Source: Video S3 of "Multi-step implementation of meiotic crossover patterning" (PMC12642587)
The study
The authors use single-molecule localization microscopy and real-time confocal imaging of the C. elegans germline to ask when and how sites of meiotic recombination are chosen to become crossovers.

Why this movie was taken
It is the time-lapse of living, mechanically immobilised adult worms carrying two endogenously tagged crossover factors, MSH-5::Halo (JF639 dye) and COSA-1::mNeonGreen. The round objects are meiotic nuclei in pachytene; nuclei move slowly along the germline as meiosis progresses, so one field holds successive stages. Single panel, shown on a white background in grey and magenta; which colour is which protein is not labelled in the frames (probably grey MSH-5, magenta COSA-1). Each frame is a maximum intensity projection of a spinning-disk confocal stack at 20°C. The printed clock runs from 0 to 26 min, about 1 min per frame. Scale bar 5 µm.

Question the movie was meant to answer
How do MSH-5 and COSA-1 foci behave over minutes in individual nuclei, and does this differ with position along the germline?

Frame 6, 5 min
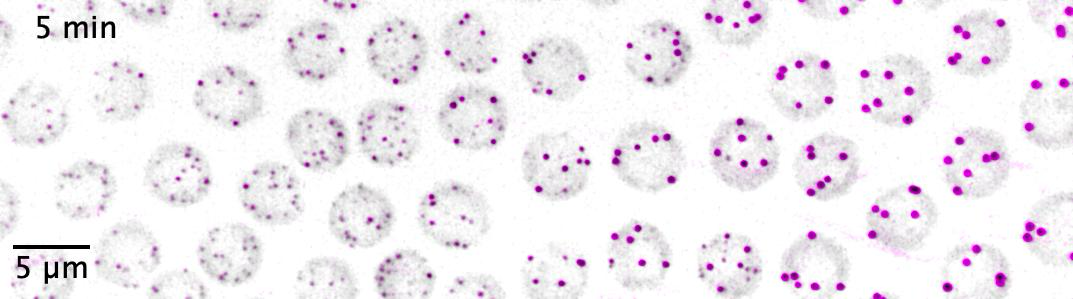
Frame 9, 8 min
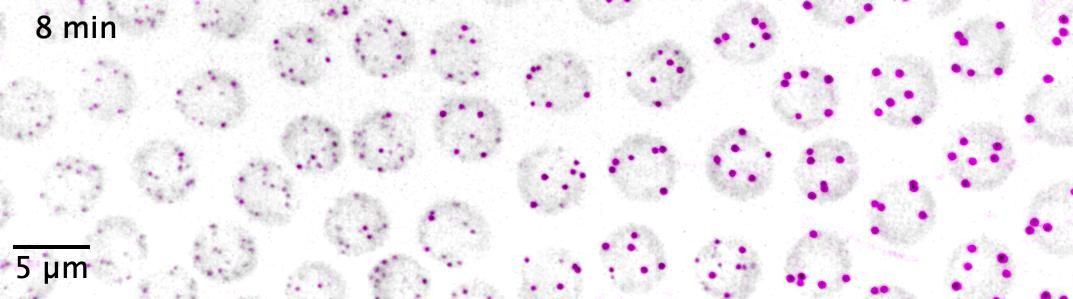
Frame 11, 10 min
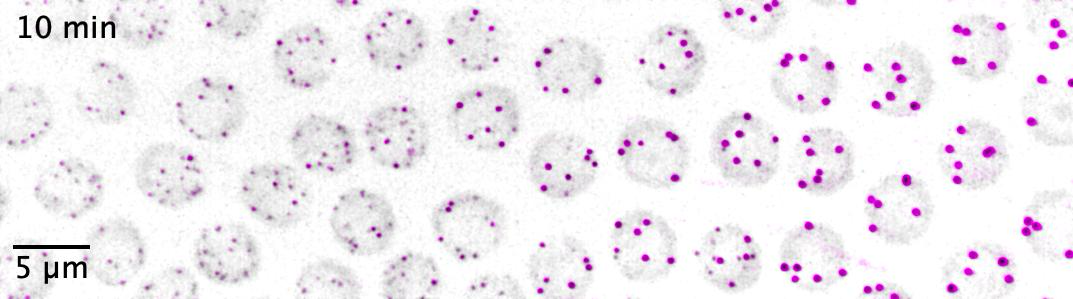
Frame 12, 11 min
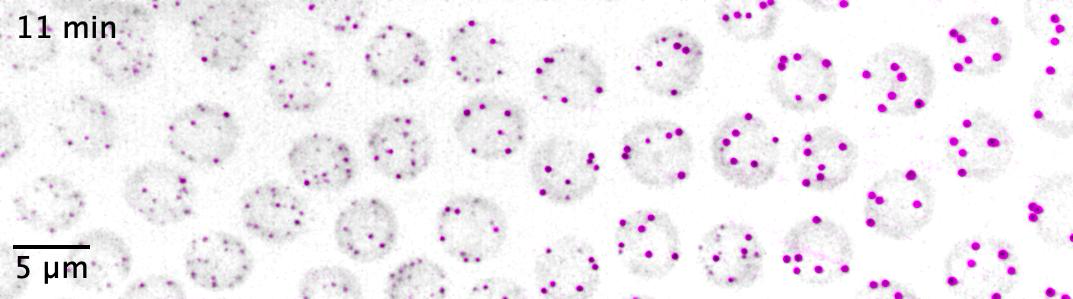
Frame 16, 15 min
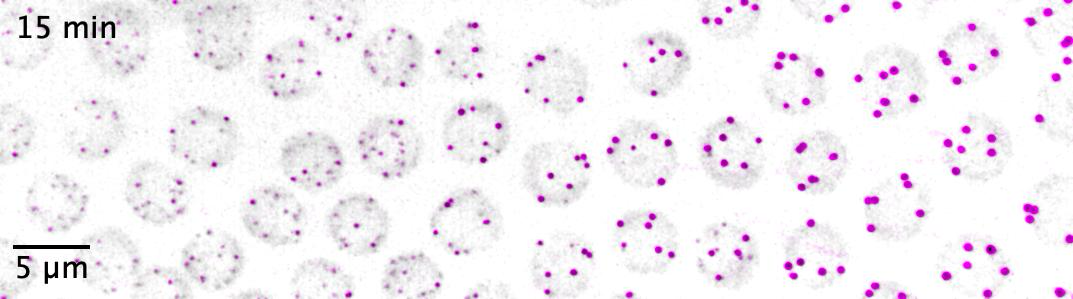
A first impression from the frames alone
COSA-1 leaves some sites within minutes while MSH-5 stays. Notes' measurements: COSA-1 at the outer site falls to about a quarter between 8 and 11 min while its MSH-5 (probable) focus stays plain, and a second site loses its remaining COSA-1 by 13 min with MSH-5 hardly changed. This order is opposite to what bleaching would give, because the MSH-5 dye is the one fading faster overall. Inference: rejection of a site may begin with COSA-1 departure, leaving an intermediate still bound by MSH-5, so the commitment step may be retaining COSA-1.

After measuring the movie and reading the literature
One weak repair site loses COSA-1 before MSH-5
At one weak DNA-repair site in one worm germ-cell nucleus, COSA-1 fell sharply within about three minutes while part of the MSH-5 stayed for the remaining fifteen; this was the only clean case found, and video compression distorts faint COSA-1.

The decisive tests, swapped tags and raw-stack tracking, cannot be run here, and the population test that could be run does not show a general order. What remains is one site.

Crossover sites in the worm germline carry MSH-5, which binds recombination intermediates, and COSA-1, which ends concentrated at six sites. The first reader saw COSA-1 leave two weak sites while MSH-5 stayed, and proposed that rejection begins with COSA-1 departure.

One of the two sites holds up. Fig. 2B gives the colours as MSH-5 grey, COSA-1 magenta. At the edge of a nucleus with many foci, displayed COSA-1 fell from 96 to 18 between clock 8 and 11 min and stayed low. MSH-5 went from 94 to 80, then to about 59 two to five minutes later, and was still a focus at 26 min. So MSH-5 partly fell too, by more than bleaching of other foci explains. The starting COSA-1 was a local peak: it read 36-61 over the three minutes before, with a second spot alongside. The second site fails: its COSA-1 flickered between 4 and 40 from the start and its MSH-5 declined.

The movie limits the claim. Colour was stored coarsely at half resolution. In simulation, dim COSA-1 is suppressed and MSH-5 slightly inflated, which favours 'grey only' readings. A constant signal cannot give the full 96-to-18 change, but the true drop is perhaps three-fold, not necessarily complete.

Across the movie, five tracks lost COSA-1 with MSH-5 kept; four are unreliable, leaving the reported site. One track gained COSA-1 at constant MSH-5, nine lost both and thirteen gained both. In the early half of the field, losses and gains at constant MSH-5 were 5 to 4. Dim foci show no lead of either protein, though that test is weak. No other movie could test the order.

The simplest reading is transient COSA-1 binding at a weak site that retains some MSH-5. The authors already report blinking COSA-1, and count MSH-5 foci lacking it; in what I read they do not follow both proteins at one site. The nearest outside paper, PMC9173770, proposes that the MSH-5 tail retains COSA-1 as a switch, and shows MSH-5 outlasting that association in a mutant. PMC11077092 argues that designation can occur without distinct COSA-1 foci.

Seen: one site where COSA-1 fell more, and slightly sooner, than MSH-5. Untested: why, whether the site was rejected, and whether keeping COSA-1 is the commitment step.

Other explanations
1. Ordered rejection, COSA-1 first and MSH-5 later: about 0.15. For: Case 1, including the partial MSH-5 drop about two minutes after COSA-1 and a decline beyond bleaching; 5 losses to 1 gain at one threshold. Against: 1 clean site, joint changes commoner, no lag, MSH-5 never seen to leave this site.
2. Overlap or identity exchange with the adjacent spot in projection: about 0.2. For: doublet in frames 7-8, brief COSA-1 peak at frame 9, and a neighbour about 10 px away that shows COSA-1 in frames 13-15 (C/M 47/33, then 37/55, then 47/87). Against: in frames 10-11, with the neighbour resolved, C (62, 64) still falls to 18 and stays low.
3. Chroma compression alone: about 0.03 for Case 1 (excluded for a constant signal), but the likeliest account of Case 2; it also exaggerates how fully COSA-1 vanishes.
4. mNeonGreen bleaching: about 0.02. Bright-focus COSA-1 rises over the movie in display units (108 to 160; the set of foci changes, so this is a weak control) and the drop is local and fast.

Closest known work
PMC12642587 (source, opened; nearest): same system, blinking COSA-1 and MSH-5-only foci; differs in giving no single-site order of loss.
PMC9173770 (opened, passages; nearest outside): CDK-2/COSA-1 phosphorylates the MSH-5 tail, which helps retain CDK-2/COSA-1. In him-14(it44); msh-5(13A), COSA-1 first sits on MSH-5, the colocalisation is lost in late pachytene, and MSH-5 persists as many foci. Same idea of COSA-1 retention as a switch, in fixed mutant tissue.
PMC11077092 (opened, passages): interaction-defective COSA-1 mutants keep six bright MSH-5 foci; it argues designation can occur without distinct COSA-1 foci, against COSA-1 retention being the commitment step.
PMC13192651, PMC6239344, PMC10831487: search abstracts only, not opened.
What is left as new: one wild-type live site where COSA-1 fell more, and slightly earlier, than MSH-5. Searches found no live order of departure; they cover titles and abstracts of open papers only.

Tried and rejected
Tests the claim needs. (1) Swapped tags: cannot be run, no such two-colour movie. (2) Ratios at many sites in raw stacks: cannot be run, only a compressed projection is available. (3) Traces aligned to COSA-1 loss: attempted as window counts; came out against a general order (1 clean site). (4) Lead/lag: null at dim foci, but weak, as even zero lag is only 0.14. (5) CDK-2 or synaptonemal complex perturbation: no data.
Rejected as causes of Case 1: bleaching of COSA-1, and codec alone. The -0.68 zero-lag correlation at bright foci is expected from display saturation and colour cross-talk and was not interpreted. First tracking run returned nothing; replaced by a check. Tracks of dim sites are short and swap identity (track 221 jumps to a bright neighbour), so counts are approximate.

